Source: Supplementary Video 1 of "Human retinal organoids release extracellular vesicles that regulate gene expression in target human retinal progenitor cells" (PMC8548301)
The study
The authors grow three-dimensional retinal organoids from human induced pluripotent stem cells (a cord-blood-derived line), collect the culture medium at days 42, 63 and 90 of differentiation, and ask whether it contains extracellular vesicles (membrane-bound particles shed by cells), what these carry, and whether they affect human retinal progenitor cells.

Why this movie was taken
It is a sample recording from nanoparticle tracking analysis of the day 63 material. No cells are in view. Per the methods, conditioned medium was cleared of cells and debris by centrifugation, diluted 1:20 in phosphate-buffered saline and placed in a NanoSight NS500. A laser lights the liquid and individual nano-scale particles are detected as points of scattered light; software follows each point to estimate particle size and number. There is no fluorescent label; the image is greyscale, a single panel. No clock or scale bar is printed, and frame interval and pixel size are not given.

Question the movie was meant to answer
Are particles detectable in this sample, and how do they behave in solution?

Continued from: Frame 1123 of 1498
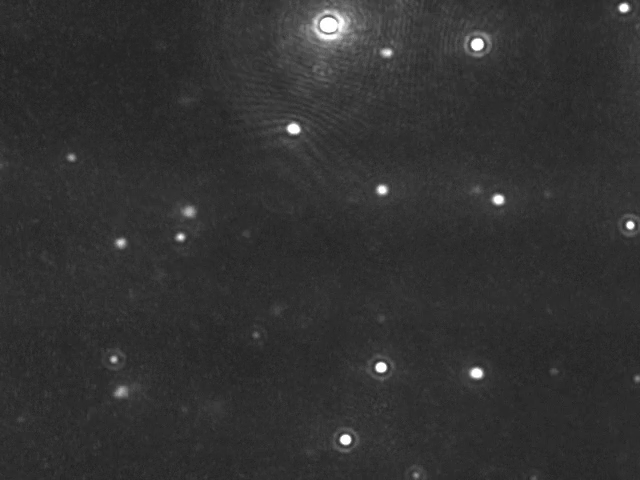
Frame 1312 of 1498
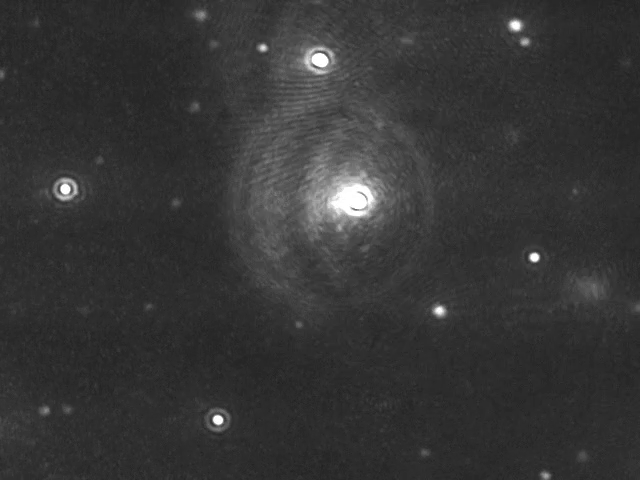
One body probably rises into the beam or focus and then keeps changing how it scatters, while the shared flow carries it obliquely upward. It can be traced from a faint blur near the lower left to the glaring centre. It sharpens, then erupts and contracts several times, once shrinking to a small spot no stronger than its neighbours. Movement in depth explains the first rise well; the repeated flares fit rotation, bobbing in depth or changing interference, but not vesicle growth. In the latest eruption its broad halo swings from one side to the opposite side within a few frames, so fixed illumination geometry alone cannot explain the flank.

Its ringed neighbour stays modest and wanders from above it to its lower left, the gap widening, narrowing and widening again, as independent jostling by water molecules would produce. The neighbour is now missing, probably masked by the glare or out of focus; fusion is not shown. Another modest particle flares near the top and is carried out, and a diffuse glare at lower right probably fades to a blur, so strong scattering is often a passing state.

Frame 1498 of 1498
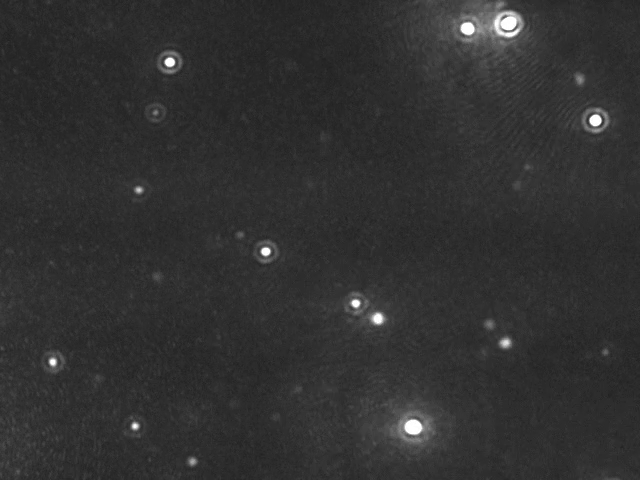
The suspended particles keep sharing an oblique drift, now less than half as fast as at the start if the frames are evenly spaced, while rearranging independently. The large central body outlasts several more cycles of strong scattering. It can probably be traced as its glare contracts, brightens and contracts again, until it drifts toward the upper right as a ringed spot. There it may fade to a faint dot before one of the two strong scatterers now at the top flares. No fragment visibly leaves, so rotation, depth changes or interference remain likelier than rupture.

A ringed particle below mid-field is approached by another until they nearly touch; the pair then turns, its gap roughly doubling before it partly closes again. They were clearly separate beforehand and their spacing keeps changing, so this is an encounter between two independent particles, not a rigid bond.

The recording therefore shows readily detectable, mostly dispersed particles that both drift and jostle. That fits vesicles shed by the organoids, but light scattering alone cannot separate these from lipoproteins or aggregates; identity needs membrane or cargo markers.

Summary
Retinal organoids are expected to release vesicles into their medium by fusing multivesicular bodies with the plasma membrane or by budding it; other work recovered exosome-marker-bearing vesicles from day 60 organoid medium (PMC10419150). This movie shows the particles left once cells and debris were removed, not their release. From frame 1, roughly two dozen or more scatter the laser, with widely differing strength. Two motions run throughout: liquid flow carries particles obliquely, while water molecules jostle each one separately, so gaps close and reopen. The drift falls steadily to about 40% of its starting speed, assuming evenly spaced frames, as a residual flow would. The flow renews the sample: strong scatterers fall from about 20 per frame early on to about 7 around frames 300–360, then recover to about 10–14. Some bodies flare and contract many times (frames 58–235, 820–982, 1213–1354) without visibly fragmenting. Close pairs usually come apart, including those touching at frames 199–223, 481 and 925. Elapsed times are unknown because no frame interval is given.

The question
Particles are clearly detectable in every frame examined. They stay mostly dispersed, share a drift, and behave as Brownian particles: after drift is removed, mean squared displacement grows nearly in proportion to the interval, from one to sixteen distinct frames. A strong flow difference between depths would make it curve upward, so jostling accounts for most of the relative motion. Without a pixel size, frame interval or dilution-corrected counts, the movie alone gives no absolute size or concentration. Nor does it show that the particles are vesicles or came from organoids: scatter-based tracking cannot separate vesicles from other nanoparticles (PMC12281464), or vesicle aggregates from large vesicles (PMC3760643).

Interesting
First, a few bodies flare far above their neighbours. The laser is not responsible, since typical scattering across all tracked particles varies by only about 5% between frames while individual particles change by tens of percent. Nor do the flaring bodies wander clearly less than ordinary scatterers, and strength of scattering does not predict wandering among longer tracks. Extreme scattering therefore need not mean extreme size; bobbing in depth, rotation or interference could produce it. Confidence is moderate, because individual tracks are short and faint particles are under-represented. Size fractionation, three-dimensional tracking and detergent treatment would help separate these options.

Second, close encounters rarely last. Pairs touch, turn and part (frames 199–232, 415–466, 475–496, 919–931), and the final pair's gap keeps changing. This suggests little stickiness in diluted buffer, but particles may pass at different depths, and one pair that turned at close range over frames 292–331 was lost before it could be resolved. Two-label mixing with three-dimensional tracking, in buffer and in undiluted medium, would test this.

Third, the steady drift deserves attention. NanoSight guidance treats drift as abnormal and lists bubbles, loose or worn tubing and poor pump contact among its causes (PMC3760643). Its slow decline favours residual flow over steady heating, though this movie cannot name the source. Drift can be subtracted, but it sweeps particles out sooner and shortens the tracks that size estimates rely on. Visible abundance also varies between sampled volumes, probably by chance. Repeated captures after the liquid has settled, with calibration beads and unconditioned medium, would reveal both effects and any background.

